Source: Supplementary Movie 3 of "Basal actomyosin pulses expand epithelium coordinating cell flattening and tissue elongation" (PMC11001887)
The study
The authors film the follicle cells, the epithelium that covers the growing oocyte, in living egg chambers dissected from Drosophila females during late oogenesis (about stages 10B to 12). They ask how the actomyosin fibers and adhesions at the basal side of these cells, which faces the extracellular matrix, relate to changes in the cells and the tissue.

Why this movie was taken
It is part of the basic description of the wild-type tissue. Three panels show the same field: left, Talin-GFP (focal adhesions) in grey; middle, LifeAct (F-actin, including basal stress fibers) in grey; right, merge with Talin green and LifeAct red. The written caption names Sqh-RFP (Myosin-II) as the second marker, but the label in the frames says LifeAct. Egg chambers were mounted slightly compressed in culture medium. The printed clock runs from 0 to 140 min, about 2 min per frame over 71 frames. A phase label is printed at top right ("Pre-wave" at the start). Scale bar 10 µm. The orientation of the egg chamber is not stated for this movie.

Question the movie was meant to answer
Do focal adhesions and basal actin fibers change over this period, and if so, how, when and where in the tissue?

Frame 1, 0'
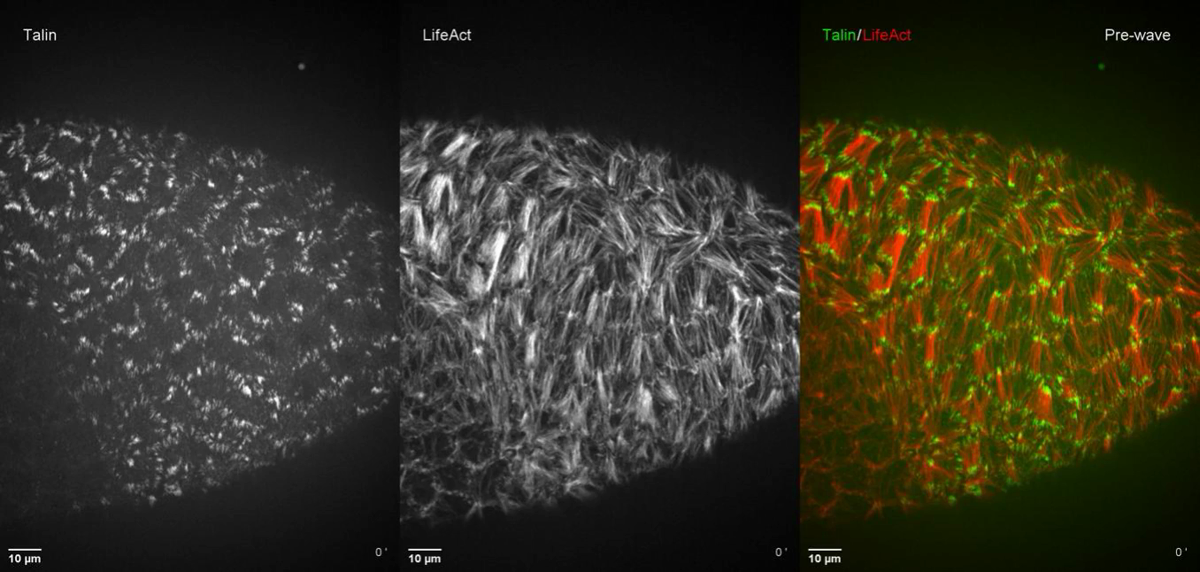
The follicle cells form a single-layered epithelium around the oocyte, with their basal surfaces against a basement membrane. There, parallel actin bundles work with Myosin-II as contractile stress fibers, and integrin adhesions containing Talin couple their ends to the matrix. In other work, these fibers lie across the egg chamber's long axis and their tension helps restrain its girth, with actomyosin levels pulsing unsynchronised between cells at stages 9 to 10. The movie asks whether this anchored array is later remodelled, and whether cells change together or in sequence; the "Pre-wave" label is the authors' staging, not yet something the tissue shows.

At this moment most cells are anchored: LifeAct marks bundles spanning their basal faces, and Talin sits in short streaks clustered at the bundle ends, as expected of load-bearing adhesions. Much of the array runs roughly across the long axis, but its alignment loosens toward the tapering pole and along one flank. A few cells carry dense, bright bundles beside neighbours with thin ones, probably different phases of pulsing, though one frame cannot show that. In one flank region away from the pole, Talin is faint and actin outlines cells more than it spans them; these cells may lack basal fibers, or the focal plane may cut above their basal surface.

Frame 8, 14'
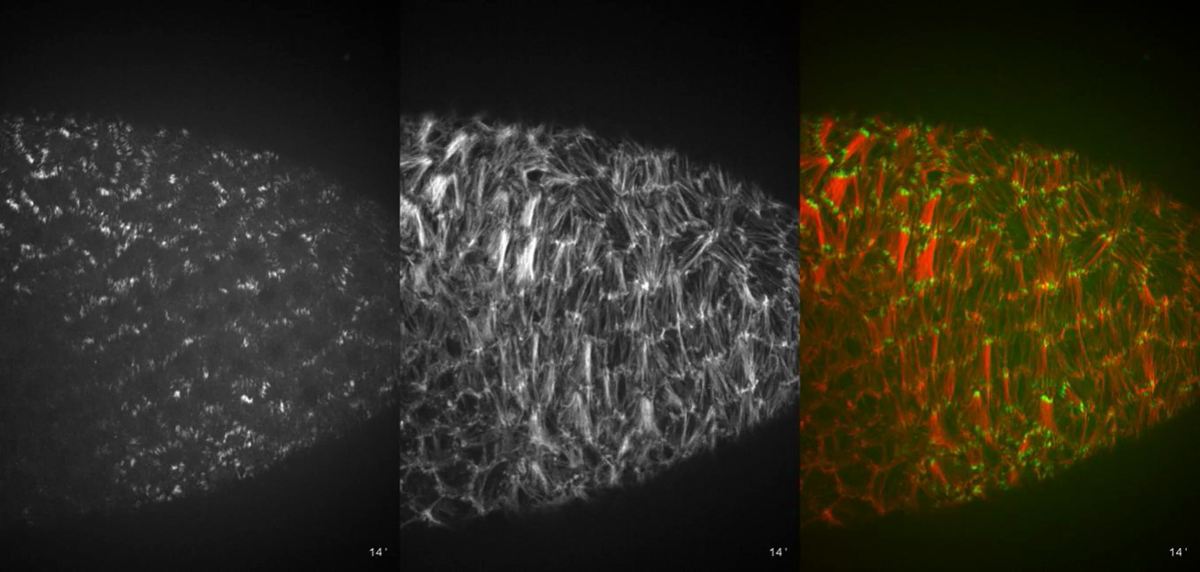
The follicle cells appear to be gradually thinning their basal stress-fiber array and reducing adhesion, but unevenly from cell to cell. In the middle of the tissue and toward the pole, LifeAct resolves sparser, more separate bundles with dark gaps between them, and Talin streaks become fewer and weaker. The remaining fibers still run across the cells between Talin spots, so the array is losing material without detaching. A patch of cells farther from the pole keeps dense bundles and strong Talin, and elsewhere single bundles strengthen while neighbours weaken, which fits unsynchronised turnover.

On the flank, more cells now show actin outlines instead of spanning fibers, with little Talin. Fiber loss may be spreading there, although a focal plane sliding above the basal surface would look similar. Bleaching probably contributes to the Talin decline, but would not by itself explain the patchiness. No clear travelling front is visible yet.

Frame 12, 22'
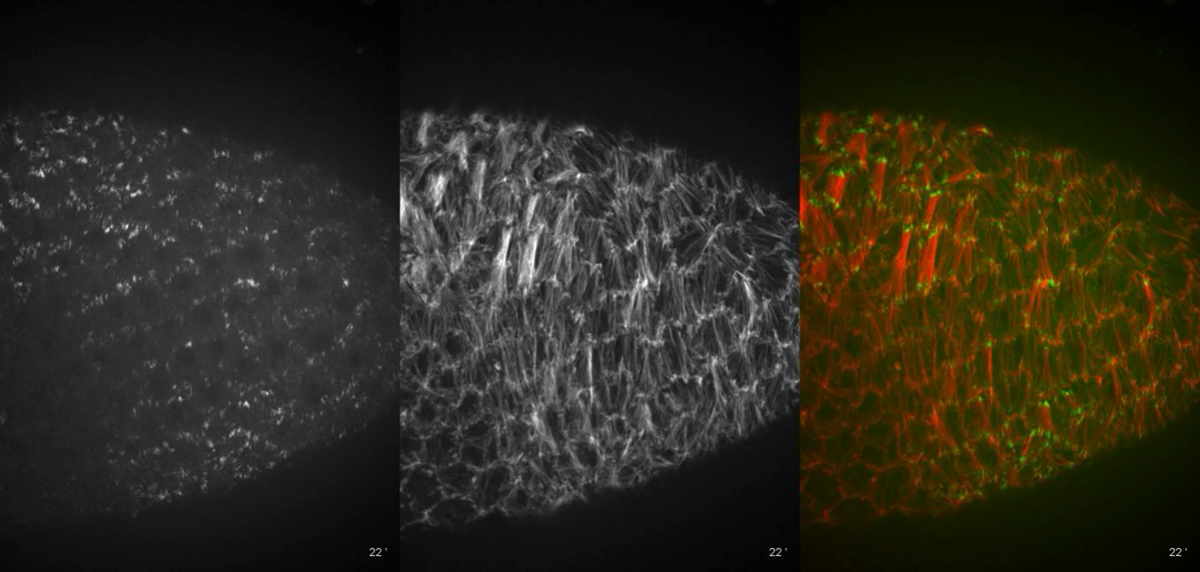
The follicle cells keep dismantling their basal arrays, and for fibers the flank is leading. There, more cells have lost spanning bundles and show LifeAct mainly as a cortical outline around a dark centre, and this state has reached further toward the middle of the tissue. A tilted focal plane could mimic the advance, but a cell nearer the pole has an open centre among neighbours that keep their fibers, which is harder to explain that way.

Adhesions decline more widely than fibers. Bright Talin clusters cover about half the area they did at 0', alike in the half near the pole and the half away from it, while the diffuse Talin signal has faded by only about a fifth, so bleaching alone does not account for it. Nucleus-sized dark spots now show in the Talin haze, so focus reaching into the cell bodies may contribute.

Elsewhere cells remain out of step. Two cells hold dense, Talin-capped bundles throughout these 8 minutes, another near the opposite flank builds one up, and a bundle in the lower flank fades. Fibers still turn over locally, probably through cell-autonomous actomyosin activity. No sharp wave is visible.

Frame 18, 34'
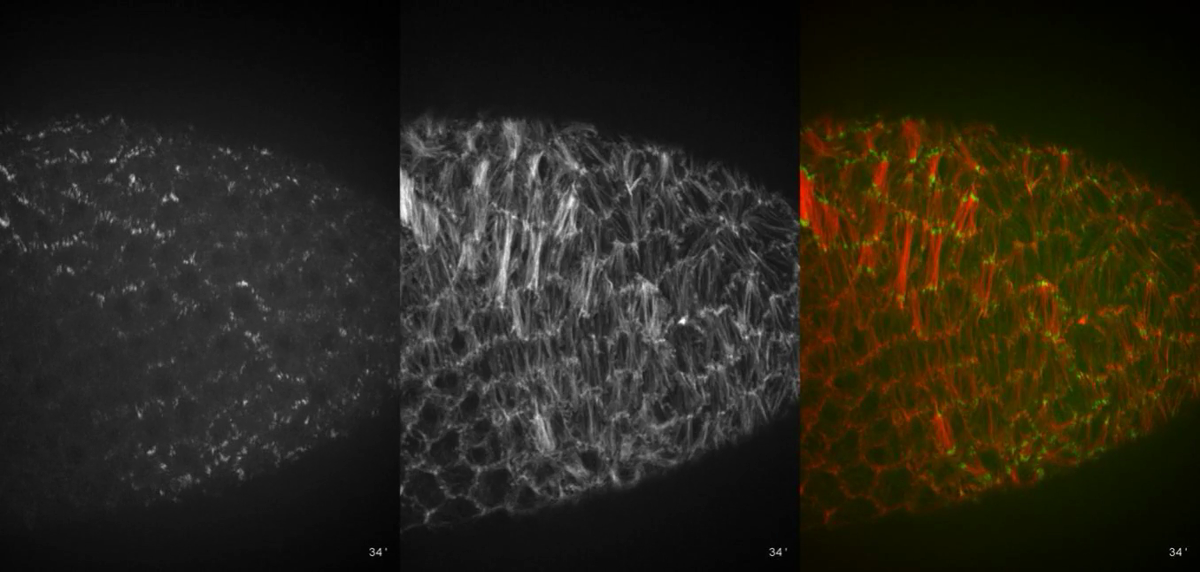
The follicle cells are passing from simple thinning into remodelling of their basal edges. The authors' "Ruffling" label appears at 30', and LifeAct now marks more jagged, continuous cell borders where fiber ends fan out. That could be actin-driven edge protrusion, but separate ruffles are not clearly resolved here. Talin has become sparser inside the field and lines up in rows and a chain along some cell boundaries, so the remaining adhesions probably sit at the edges where fibers end.

Flank cells farther from the pole keep their open centres and cortical actin, with outlines that are sharper and rounder. Elsewhere fibers still turn over: a mid-tissue cell builds a broad bundle until about 30' and then weakens, a thin bundle nearby fades, and the upper-flank bundles persist.

The open-centred cell near the pole I noted at 22' no longer stands out from its fiber-bearing neighbours, so its loss was probably transient and is weaker evidence against a tilted focal plane. No sharp front is visible yet.

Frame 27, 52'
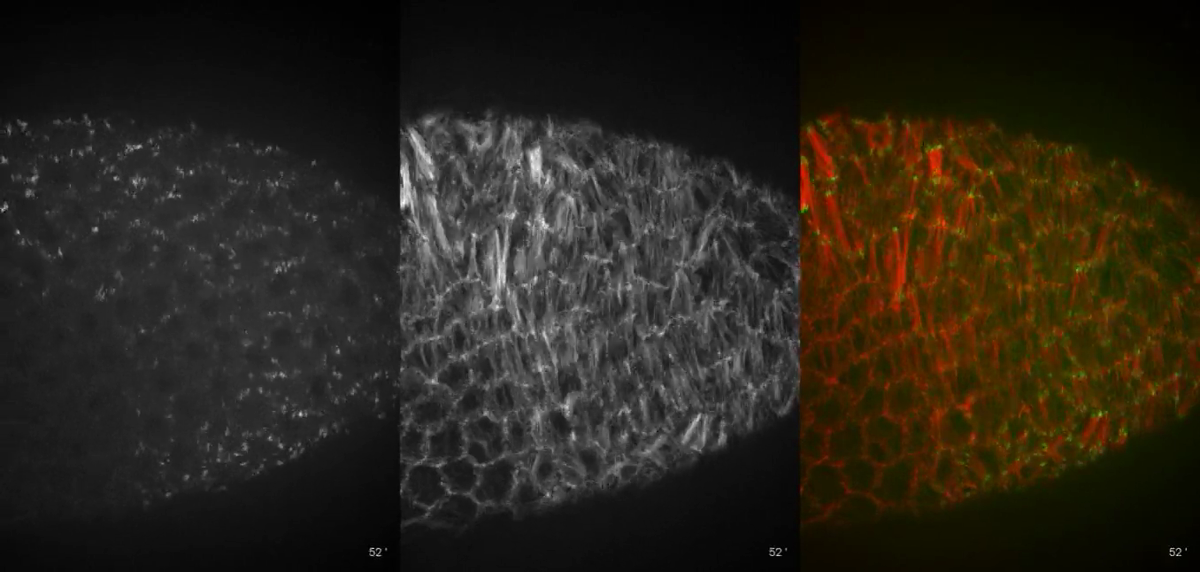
The follicle cells are extending the fiber-free state from the flank, and it now looks like a graded, directional advance. More cells away from the pole show smooth LifeAct outlines around dark centres, a cell row or two further into mid-tissue than at 34', and a broad bundle in their path fades by about 46'. Talin stays nearly absent there, so these cells have probably released their basal anchorage and kept cortical actin. A tilting focal plane or slight rolling could still contribute.

Ahead of this zone, cells keep remodelling out of step. Several upper mid-tissue bundles thin after 40', while one pair persists and another bundle strengthens nearby; toward the pole on the lower flank, new short bundles appear where Talin remains plentiful. Many other basal faces show finer fibers over a hazier actin background, perhaps from bundle disassembly or a loose meshwork.

The Talin chain I noted at 34' breaks up by about 44', so those edge adhesions were short-lived.

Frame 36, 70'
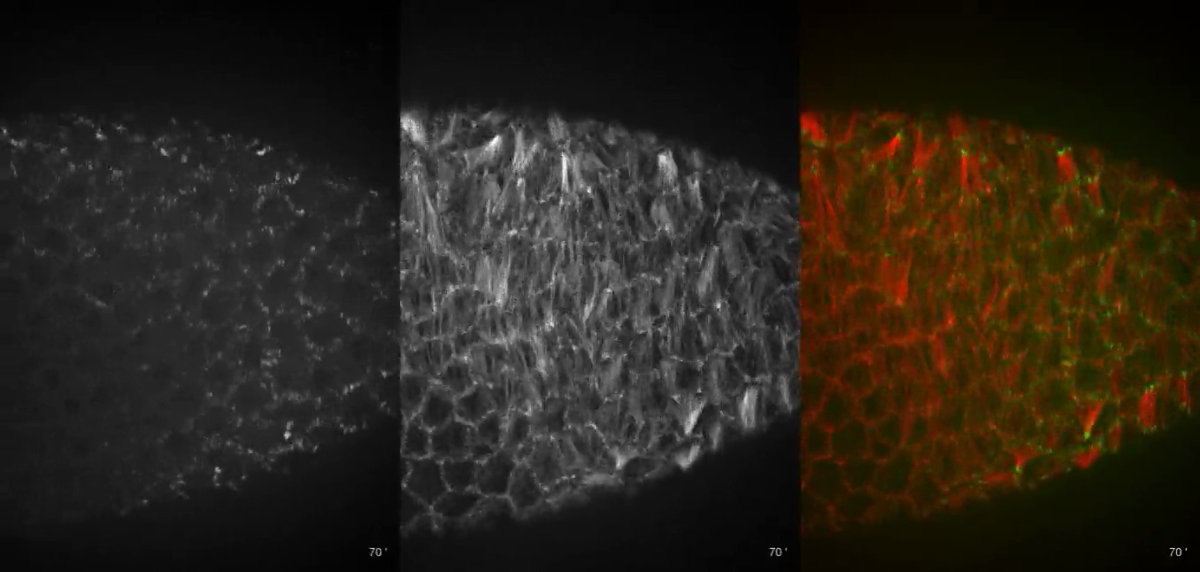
The follicle cells are redistributing contractile activity rather than simply losing fibers. The fiber-free flank barely advances over these 18 minutes: its cells keep smooth cortical LifeAct outlines and almost no Talin, so the directional spread I described at 52' has slowed or paused.

Elsewhere, cells switch bundles in and out individually. Away from the pole, the long upper-flank bundles dim and splay after about 60', and the persistent mid-tissue bundle broadens into a diffuse fan by 68', probably as its filaments loosen or the cell recruits fibers alongside it. Meanwhile, scattered cells along both flanks toward the pole build short, dense, wedge-shaped bundles, with Talin clustered at several of their ends, suggesting strong local contraction on anchored ends.

Adhesion now diverges along the tissue. Bright Talin clusters thin from about 3% to 2% of the area away from the pole but recover from about 4% to 5% nearer it, where many trace cell borders. The round dark centres inside those borders are about 6 µm across in the diffuse Talin and are probably nuclei, so this optical section includes cell bodies and the border pattern need not mean that adhesions have moved. A coordinated wave is still not evident.

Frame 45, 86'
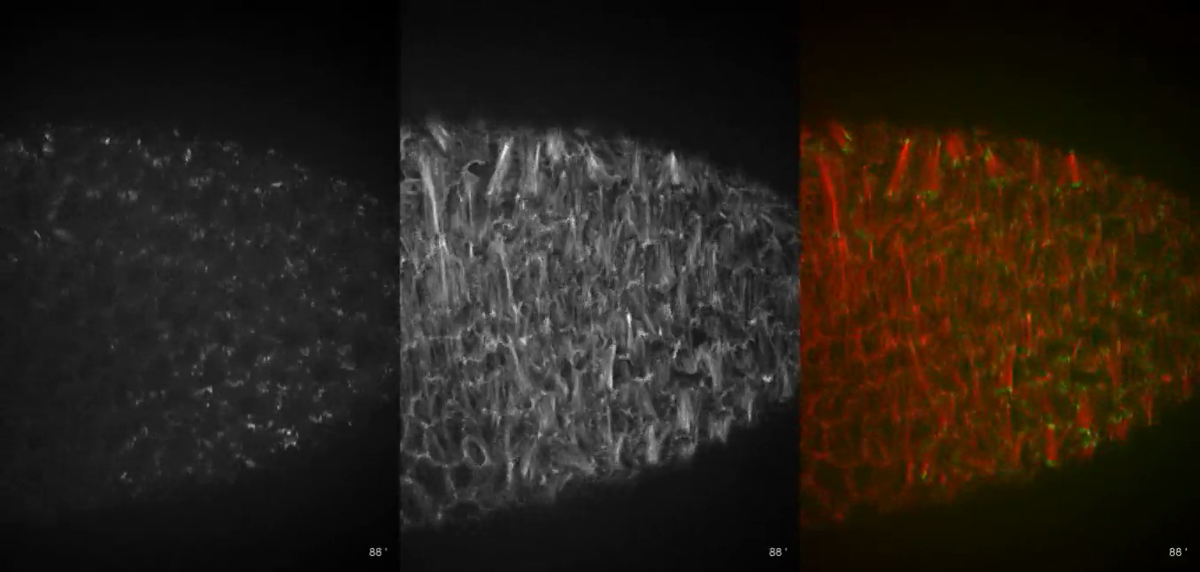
The follicle cells are concentrating actin into slender bundles in several places while borders around them become jagged and curled. The splayed mid-tissue bundle fades by about 76', whereas the long upper-flank bundle I described as dimming re-forms by about 76' and persists to the printed 88'. Another cell, in the lower mid-tissue, builds a compact bundle from about 78' to 80'. These separate sites favour local actomyosin cycles over a shared contraction.

By 84' to 88', dark openings edged by LifeAct appear between fiber-bearing cells, one on the lower flank toward the pole and another in the upper flank. Neighbouring basal edges are probably retracting and ruffling there, though small focus changes could expose similar gaps. Talin remains in short clusters mainly toward the pole on the lower flank, so anchorage is still regional.

The open-centred flank zone shrinks abruptly as hazy actin and fibers enter view. Most of that happens between 84' and 88', and the tissue outline contracts by about 6% between 86' and 88'. So sudden a change fits a shift of focus or position better than cells all building fibers at once, and it weakens my reading of the zone's earlier advance as directional fiber loss.

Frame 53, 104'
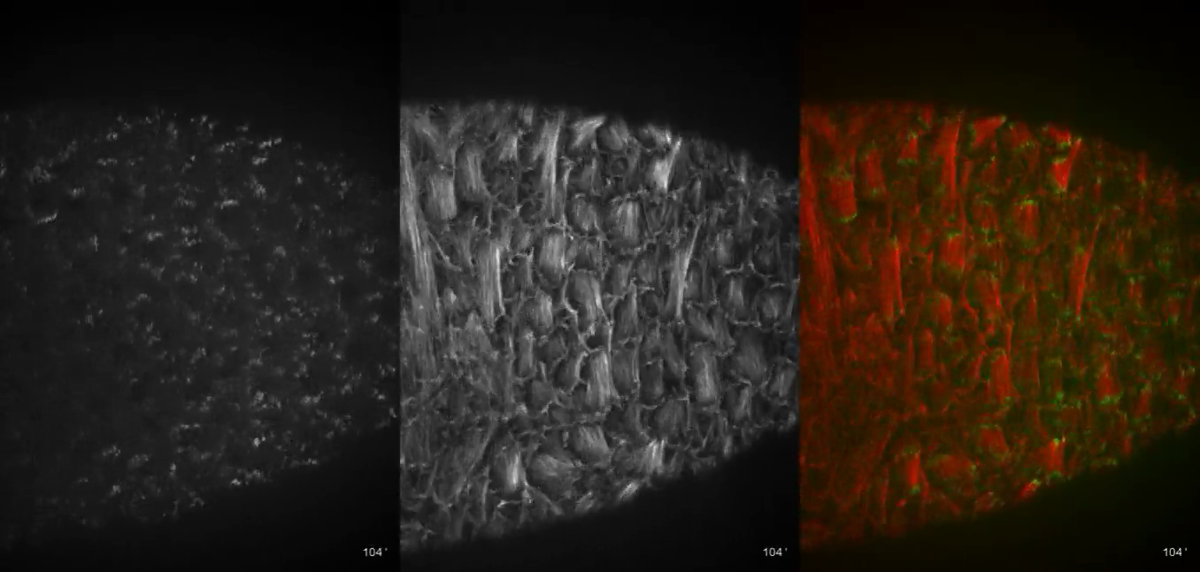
The follicle cells now rebuild strong basal arrays, many within about 10 minutes, under the authors' "Increasing" (90') and then "Spreading" (100') labels. Individual cells in the upper flank and mid-tissue pack LifeAct into compact blocks from about 94'. By 98' to 104' similar blocks fill most cells from mid-tissue to the pole, while the region farther from the pole on the lower flank lags and stays hazy. This suggests a regional rise spreading unevenly, rather than the purely local cycles I emphasised at 86'.

Talin clusters multiply and reach farther from the pole, often capping the bundle ends; their coverage rises from about 3% to 5% of the tissue while the diffuse signal keeps fading, so bleaching cannot explain it. Fibers and adhesions thus rise together, probably because tension and integrin anchorage reinforce each other. Dark gaps with curled actin edges surround many blocks, consistent with contracting basal faces and protrusive borders.

The epithelium also starts to move: until about 90' it crept slowly toward the pole, but now cells farther away slide away from it while those beside the pole hardly shift. The former open-centred flank shows fibers, so its state was reversible or partly focal, and a shift in focus may contribute to the apparent gain.

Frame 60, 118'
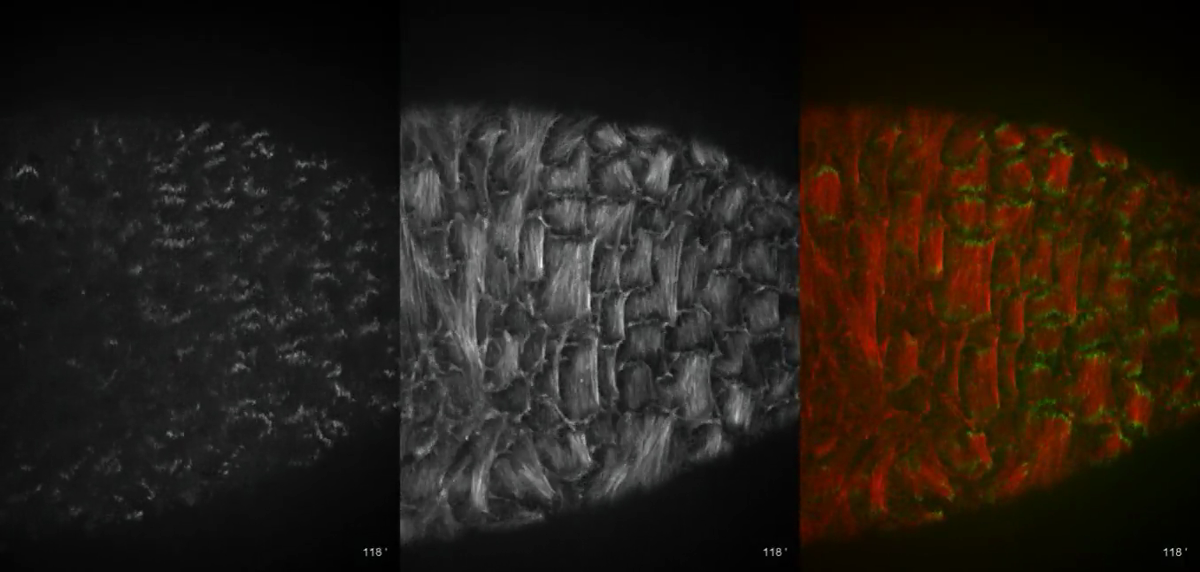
The follicle epithelium is now spreading along its long axis while its cells turn compact bundles into broad, evenly anchored arrays. Since 104', cells far from the pole have slid about 5 µm away from it and those beside it only about 1 µm, so the tissue between lengthens rather than drifting as one piece. From mid-tissue to the pole, LifeAct fibers spread across whole basal faces, which become blocky with straighter borders; the curled edges become fewer, but dark grooves still separate many blocks. One mid-tissue cell widens its narrow bundle into a large fan mainly between 112' and 116', whereas its neighbour keeps a slender one, so cells still differ in timing.

Talin reorganises alongside. Its clusters rise most steeply between 104' and 112', from about 6% to 9% of the pole-side half but only 4% to 5% away from it, and become comb-like rows along the cell ends. Each tooth probably anchors one fiber, spreading tension across the cell's width and linking neighbours mechanically through the matrix.

Farther from the pole, cells have long, splayed actin but little Talin, so strong anchorage remains regional; poor basal focus could contribute. The contracted, ruffled faces of 104' now look like a transitional state before basal re-spreading. What drives the lengthening is not shown; active spreading, or a growing oocyte stretching the epithelium, are both possible.

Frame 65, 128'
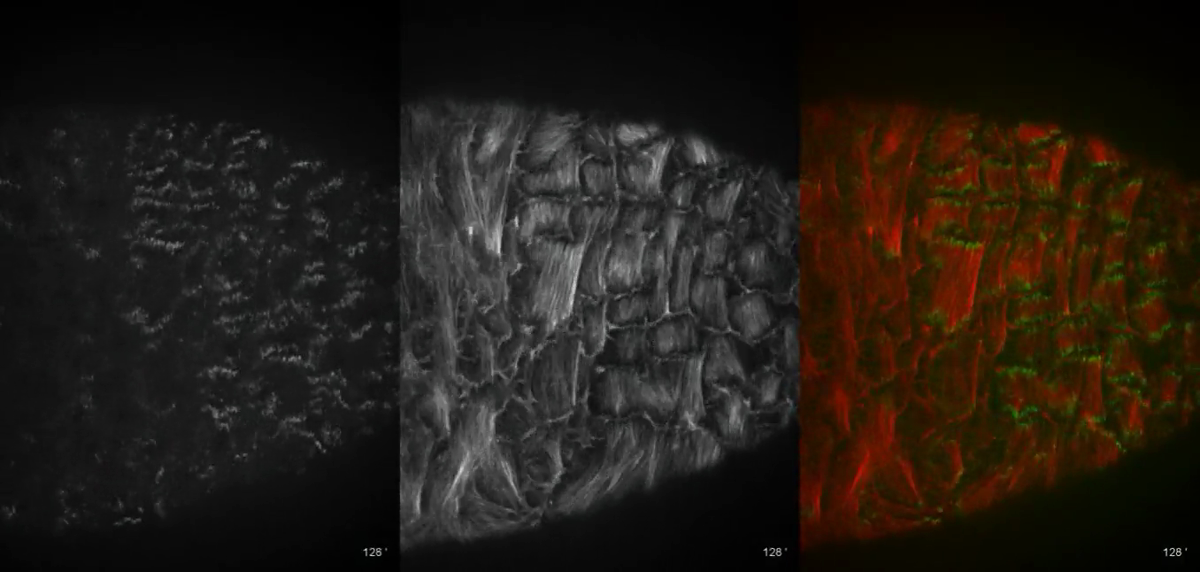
The follicle epithelium keeps lengthening while it divides into two zones: an anchored one from mid-tissue to the pole, and one farther away where adhesion is weak. Cells far from the pole slide another 4 µm or so away from it, and those beside it less than 1 µm, so the region between stretches by about 5% in 10 minutes. Toward the pole, basal faces widen into broad blocks that meet along thin LifeAct borders, and their fibers become finer and more evenly spread. Talin combs line up into longer rows, clearest in the upper flank from about 122', so cells there probably share load across many small anchors.

At the zone border, some cells lose their bundles. The slender one beside the large fan fades from 122' and is a remnant by 126', and lower mid-tissue and lower-flank bundles thin to outlines with jagged edges. The large fan persists, so disassembly remains cell-specific.

Farther from the pole, scattered Talin dims while actin gathers into converging bundles with small Talin clusters at several of their tips, suggesting contraction on few anchors. The Talin border shifts away from the pole with the cells that carry it, so it is moved by this spreading and does not by itself show adhesion advancing from cell to cell.

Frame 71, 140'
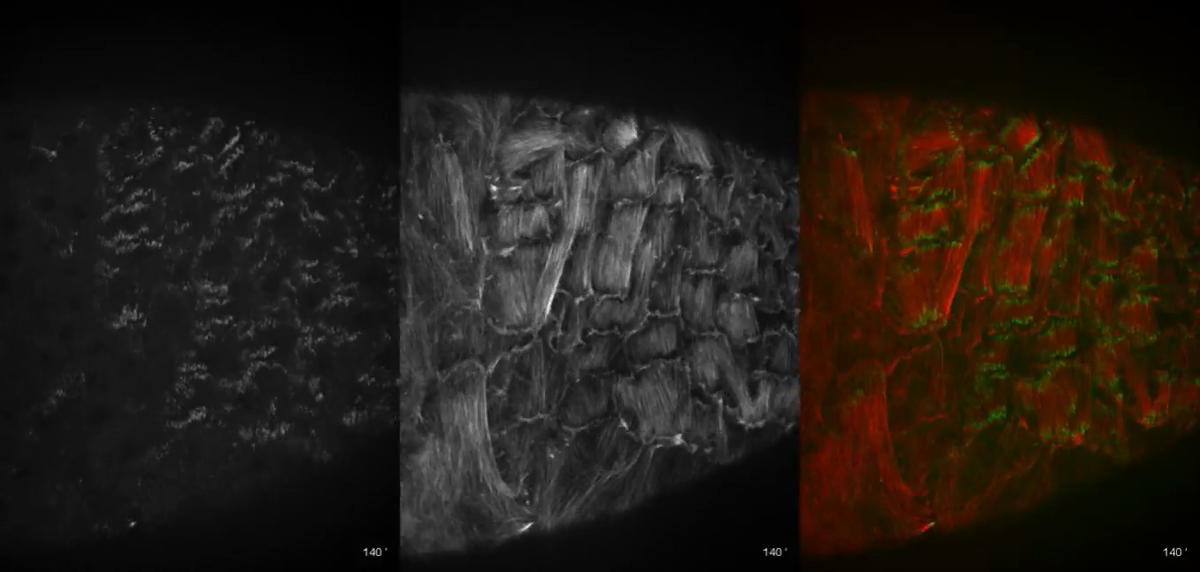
The follicle cells end the movie still anchored from mid-tissue to the pole, and the tissue is still lengthening, though more slowly. They keep sorting fibers within individual basal faces. The large mid-tissue fan that persisted at 128' becomes uneven from about 132': fibers along its poleward edge brighten while the rest dims. By 136' to 140' the bright strand lines up with another in the next cell, probably carrying tension across both. A poleward neighbour lengthens its block into a broad array from about 134', and a lower mid-tissue cell widens from about 132'.

Talin combs remain on many of these ends, though shorter and less aligned, so anchorage is being remodelled more than lost. Farther from the pole, Talin becomes very sparse and the actin haze thins, yet converging lower-flank bundles rearrange into a broad, parallel array by about 132'. A row of Talin clusters caps that array's upper end, and a converging bundle on the upper flank is capped at both ends, so the clearest remaining fibers keep a few concentrated anchors.

The adhesion border is again carried away from the pole with its cells. Since about 100', cells near the pole have enlarged by roughly a fifth while those farther away became slightly compressed. That uneven spreading, rather than a clear travelling front, is what this egg chamber shows.

